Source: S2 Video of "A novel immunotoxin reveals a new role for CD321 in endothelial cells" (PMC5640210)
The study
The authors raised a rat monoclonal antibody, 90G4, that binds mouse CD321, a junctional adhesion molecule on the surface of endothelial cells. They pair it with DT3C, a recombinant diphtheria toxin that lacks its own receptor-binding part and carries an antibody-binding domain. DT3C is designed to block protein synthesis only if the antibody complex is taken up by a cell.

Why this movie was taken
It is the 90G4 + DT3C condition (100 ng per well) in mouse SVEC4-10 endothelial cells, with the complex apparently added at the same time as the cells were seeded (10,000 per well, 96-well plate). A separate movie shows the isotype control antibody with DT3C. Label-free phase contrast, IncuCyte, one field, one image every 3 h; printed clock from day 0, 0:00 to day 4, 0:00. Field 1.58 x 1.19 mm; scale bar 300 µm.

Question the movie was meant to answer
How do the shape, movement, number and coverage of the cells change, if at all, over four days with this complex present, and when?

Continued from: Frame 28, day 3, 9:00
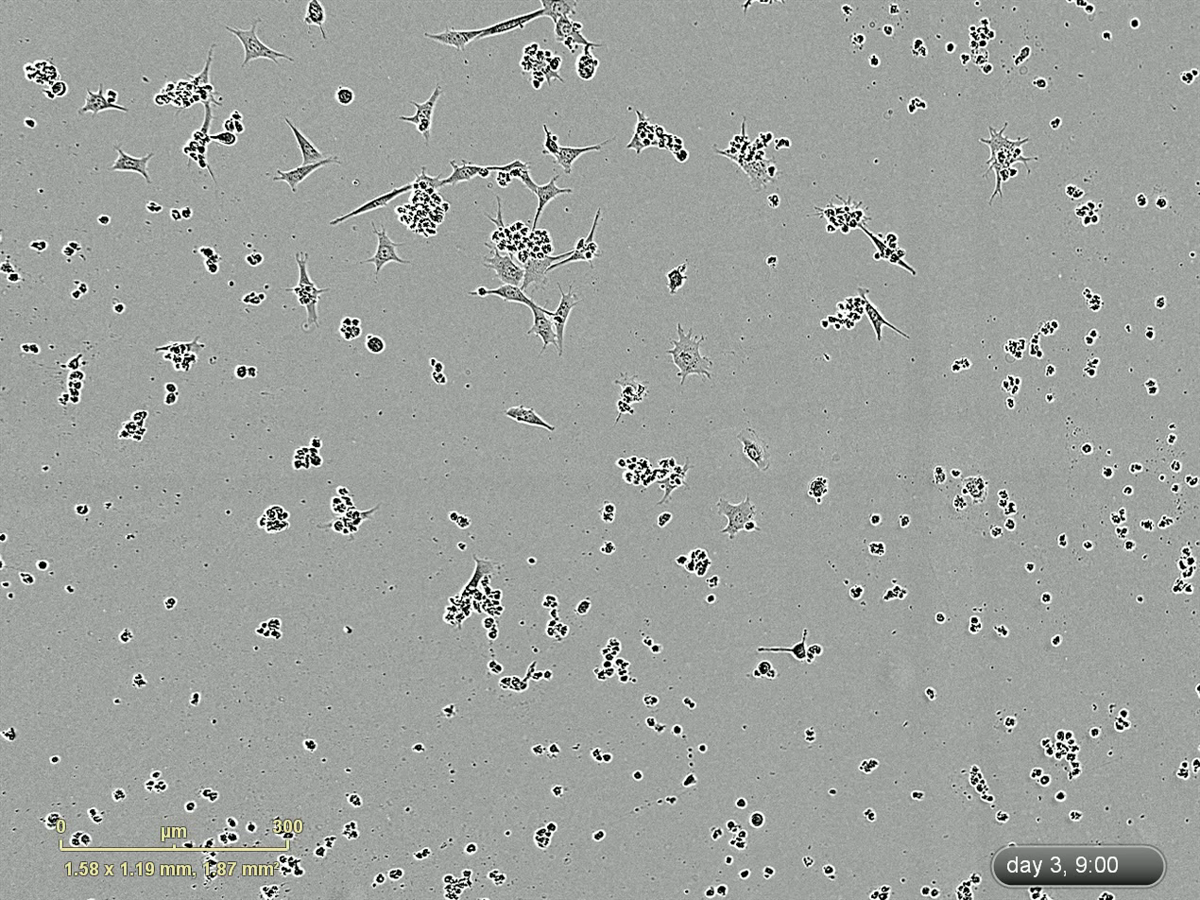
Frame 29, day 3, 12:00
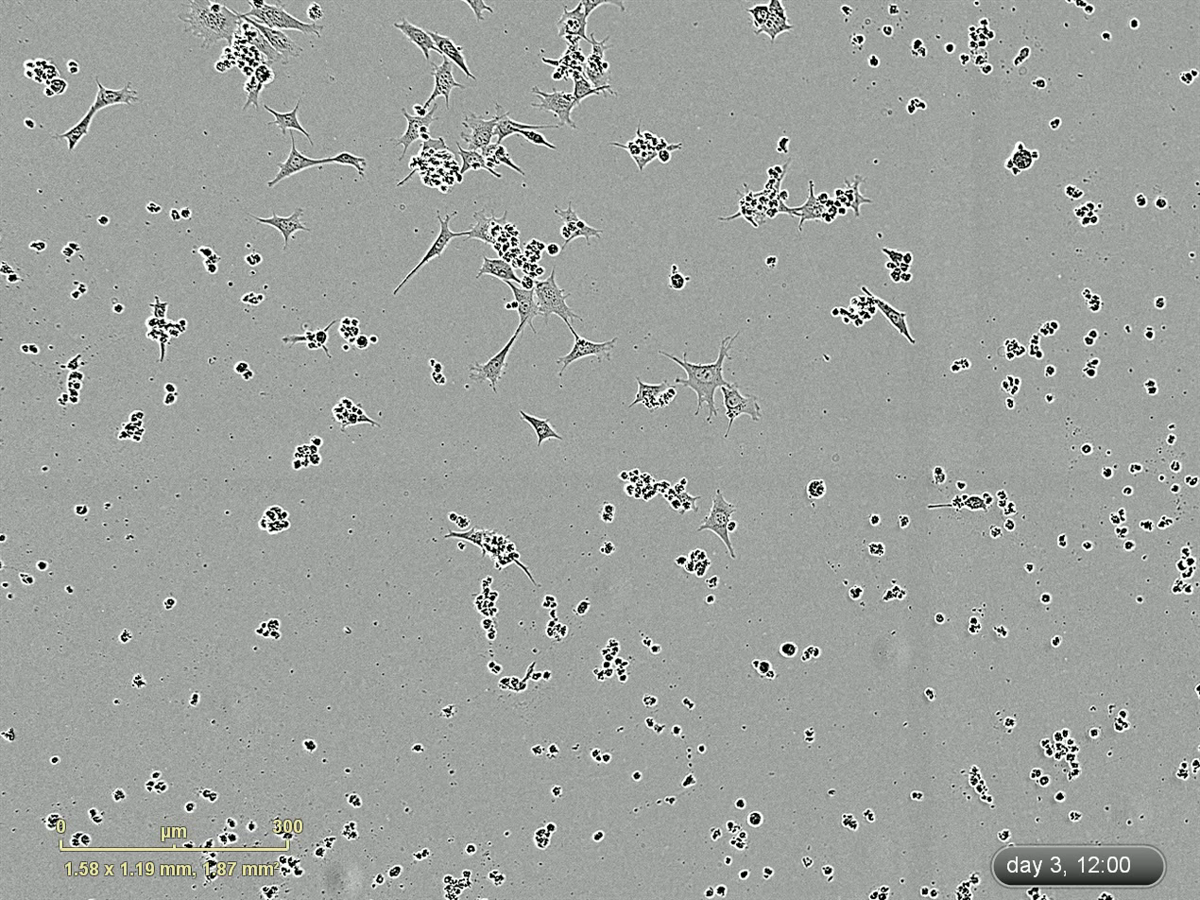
The surviving SVEC4-10 cells are still highly motile and seem to gain slightly, mostly near the upper edge. There, broad cells surround a debris pile, so entry could explain the rise. The central gathering loosens as cells fan outward on thin processes, again transient contact rather than a sheet.

Living cells still haul the dead: a debris-laden cell left of centre has probably carried its load about 130 µm. Below centre, another stretches to about 135 µm and leaves part of its pile behind, favouring external attachment over engulfment. The new neighbour beside the broad cell right of centre is probably the nearby cell, arrived from about 60 µm away, not a daughter.

The spread debris-laden cell on the upper right has drawn in all its processes. It is now a single round body about 25 µm across with its outline intact, and still carries a few small dead bodies. That is how an adherent cell enters mitosis; early death or temporary retraction cannot be ruled out from this image alone.

Late death continues. The round body beside the left-hand clump has broken into smaller bodies, and the contracted lower-right cell is now round without its process, fitting apoptosis. The round cell farther up is gone without obvious fragments, so it may have respread or divided. Most survivors probably still translate, yet coverage stays very low.

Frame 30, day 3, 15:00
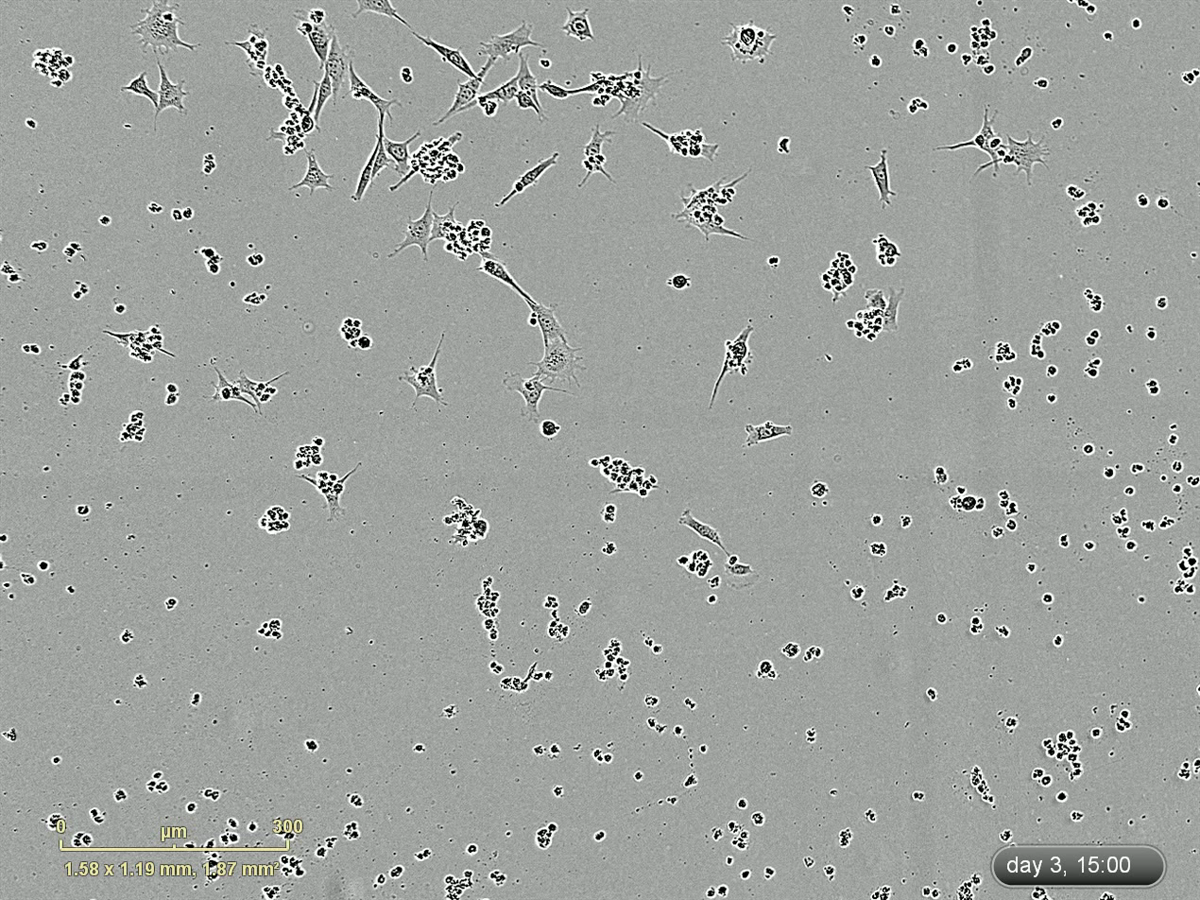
The surviving SVEC4-10 cells keep moving and probably gain slightly, and one has very probably divided. The rounded upper-right cell gives way to two spread, touching cells, well inside the field, which share its few dead bodies between them. Those bodies are too small and too few to have hidden a second cell in the last image, and no other spread cell lay close by, so mitosis followed by respreading is the simplest explanation. A cell that cycles must make new protein, so translation persists in at least this survivor. The single cell below and right of centre also becomes two, but a spread cell has left the adjacent pile, so migration explains that equally well.

Elsewhere the trio right of centre disperses, and cells near the upper edge regroup into thin chains, again transient contacts.

Death continues. A round body in the lower field breaks into smaller bodies, and a debris-bearing cell farther right loses its process and becomes dense and round, fitting apoptosis. The small spindle below the central group gives way to a blebbed round cell, dying or mitotic. Slow renewal in cells with low toxin exposure probably now balances or slightly exceeds late toxicity, but coverage stays very low.

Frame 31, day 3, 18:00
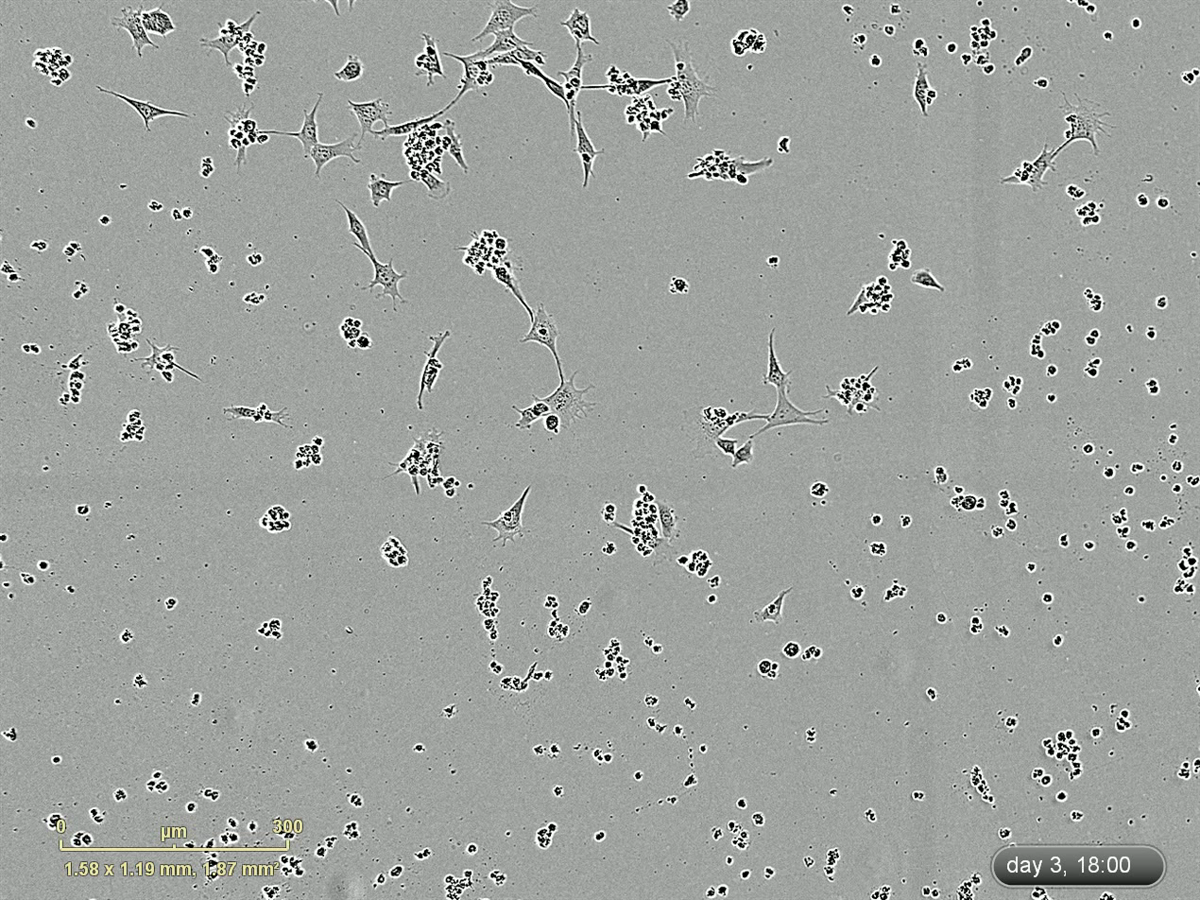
The surviving SVEC4-10 cells keep dispersing and regrouping and probably still gain slightly, with the rise now clearest right of centre. Five or so cells touch there, where two debris-laden cells lay at 15:00. Two are small, compact and paired, as fresh daughters would be, but several neighbours have also shifted, so arrival explains part of the gain. The two probable daughters on the upper right stay spread and crawl apart, still joined by one long process, so both are viable.

Dead clusters again prove to be mobile cargo. The pile below and left of centre has left its place, and a spread cell lies about 60 µm away, probably emerged from beneath it. On the left, a cell now stands beside most of its former load, more evidence for external attachment.

The rounded cells near the centre show no daughters; one is fragmenting, which favours apoptosis. A spiky debris-laden cell near the top edge gives way to a compact clump, through death or departure. Renewal still barely outpaces loss, and coverage stays very low.

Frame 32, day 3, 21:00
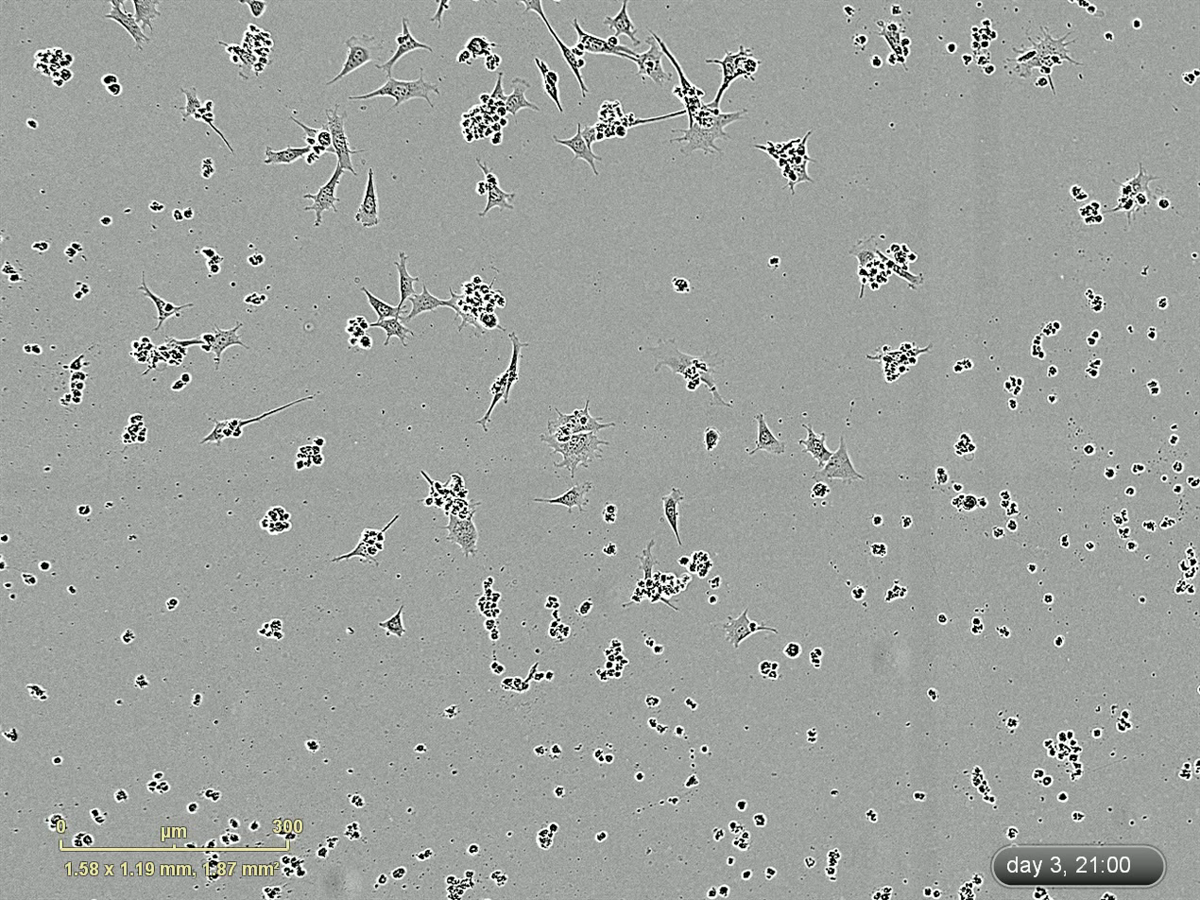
The surviving SVEC4-10 cells remain strongly motile and probably still gain slightly. The best new candidate for division is left of centre, where two linked cells give way to four small, touching ones. Both could have divided within 3 h, but neighbours from above could equally have joined.

The five-cell group right of centre scatters into about four spread cells and one new rounded body, dying or mitotic, so its compact pair remains unproven as daughters. The two probable daughters on the upper right are now about 220 µm apart and still well spread, so they have detached from each other and both remain viable.

More cells hidden by debris appear. A compact clump on the lower left has gone, and a debris-laden spindle lies about 40 µm away. The clump near the top edge that I left as death or departure was probably also a living, retracted cell, because a spread debris-laden cell now stands close by.

I see no certain new collapse. Most survivors probably keep enough translation, through low uptake or fading toxin action, though coverage stays very low.

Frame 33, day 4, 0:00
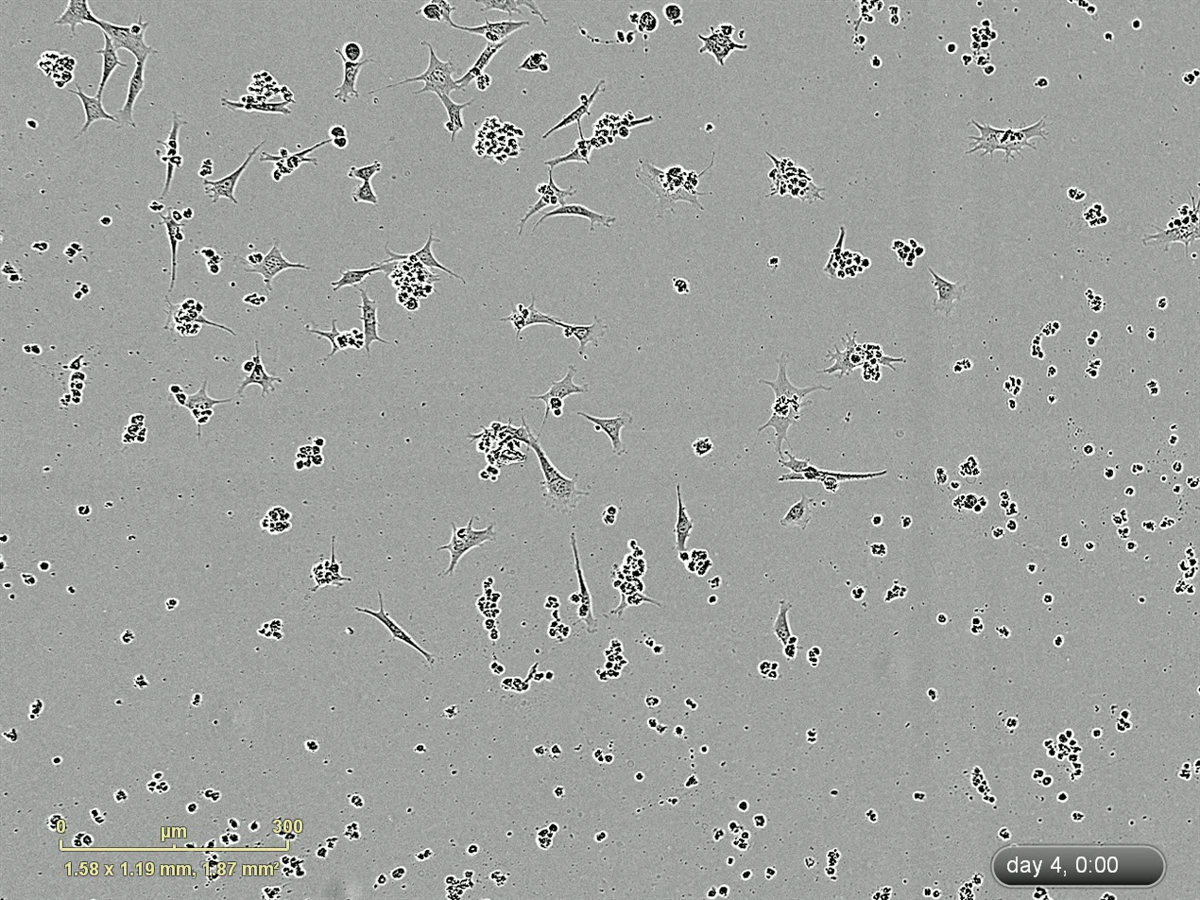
The surviving SVEC4-10 cells end day 4 motile and probably more numerous, but the monolayer never forms. Much of the latest gain lies at the upper-left edge, where entry could explain it. Division may add to it: in the upper field a single compact spindle has given way, in almost the same spot, to two small, matching cells that touch at a narrow waist, as fresh daughters do. The four touching cells left of centre have given way to about four spread cells around a pile lying some 90 µm from its earlier place, so they are probably viable, though still unproven as daughters. Right of centre, one debris pile opens into a broad cell and another splits beside a small spread cell, again revealing hidden survivors.

Death continues: near the top edge a beaded trail appears, which fits apoptosis, but the smooth round cells beside it could be dying or mitotic. The body that rounded up right of centre has become granular without daughters, favouring death.

Overall, heavy early loss gives way after about day 2 to slow renewal among survivors. The isotype-control culture closed into a monolayer by about day 1, 0:00, so the loss depends on 90G4. Delayed translation block with uneven uptake fits, though neither uptake nor translation is visible.

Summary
SVEC4-10 cells normally spread, crawl, divide and join into a sheet. If 90G4 carries DT3C inside, known toxin biology predicts inactivated elongation factor 2, halted translation and gradual loss of short-lived survival proteins. At day 0, 0:00 the culture held stretched cells and many compact ovals, the same two shapes as the isotype control, but it was sparser and littered with dead bodies, so killing had probably begun. Most compact cells fragmented in place by 21 h. Stretched cells then died one by one through day 1, each retracting and breaking into dense bodies within about 3 h, which fits apoptosis after a variable delay.

Recognisable spread cells fell from about 50 at 21 h to about 30 by day 1, 18:00, and stayed there at day 2, 0:00, mostly in the upper and central field. Losses then slowed. Survivors kept crawling, making brief contacts and dragging debris, and by day 4 there were roughly 50–55, so the gains I repeatedly called slight add up to nearly a doubling in two days. Division very probably contributes: at day 2, 0:00 a touching round pair was followed by two extra spread cells, and on day 3 one upper-right cell rounded up and was replaced by two. Entry across the edges and emergence from debris also add cells. Low uptake or fading toxin action probably spared these survivors.

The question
The movie answers the descriptive question clearly. Between day 0, 0:00 and day 1, 18:00 the living population collapses, and the remaining cells are stretched and isolated. Their shape and movement stay dynamic. Number roughly holds in early day 2 (about 35 at day 2, 21:00), rises to the mid-40s by day 3, 9:00, and further by day 4, 0:00, mainly in the upper half. Coverage remains very low and no monolayer forms.

The isotype movie gives the contrast: with control antibody and DT3C, cells spread and multiply to a closed sheet by about day 1, 0:00 and keep it, although dead bodies gather on the crowded sheet from about day 2. The loss here therefore depends on 90G4. In the paper's second pair of movies, 90G4 cells first fill the field like their isotype control, then break up while the control sheet persists, which agrees. Delayed translation block in most cells fits, but neither uptake nor translation is visible, and separating antibody from toxin effects needs 90G4 alone.

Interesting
1. A fraction survives and expands again. It may have low CD321, poor uptake or intrinsic toxin resistance, or the complex may be exhausted; cells with partial translation block can recover once diphtheria toxin is removed (PMC5802730). Survival is clear; the reason is not. Survivors are nearly all of the stretched shape, whereas the compact, cobblestone-forming cells vanish first, so CD321 level or junctional uptake may differ between the two; that is a guess. Re-dose survivors, sort them by CD321, and measure translation by puromycin labelling.

2. Living cells gather and haul the dead. From day 1, 18:00 to day 4, about 83% of the dense material in the cell-free lower field stays in place, but only about 18% in the populated upper field. Surface adhesion is likely, because cells also leave piles behind; some engulfment remains possible. Test with pH-sensitive dye on dead cells, confocal imaging and phosphatidylserine masking.

3. Survivors' contacts come and go within hours, even in groups, while compact cells in the isotype control already form islands at clock zero. Low density or loss of the compact cells may explain this, but bound 90G4 could disturb CD321 adhesion, or partial translation block could limit junction proteins. My confidence in either alternative is low. Compare density-matched untreated cells, 90G4 alone and isotype plus DT3C, staining VE-cadherin and ZO-1.

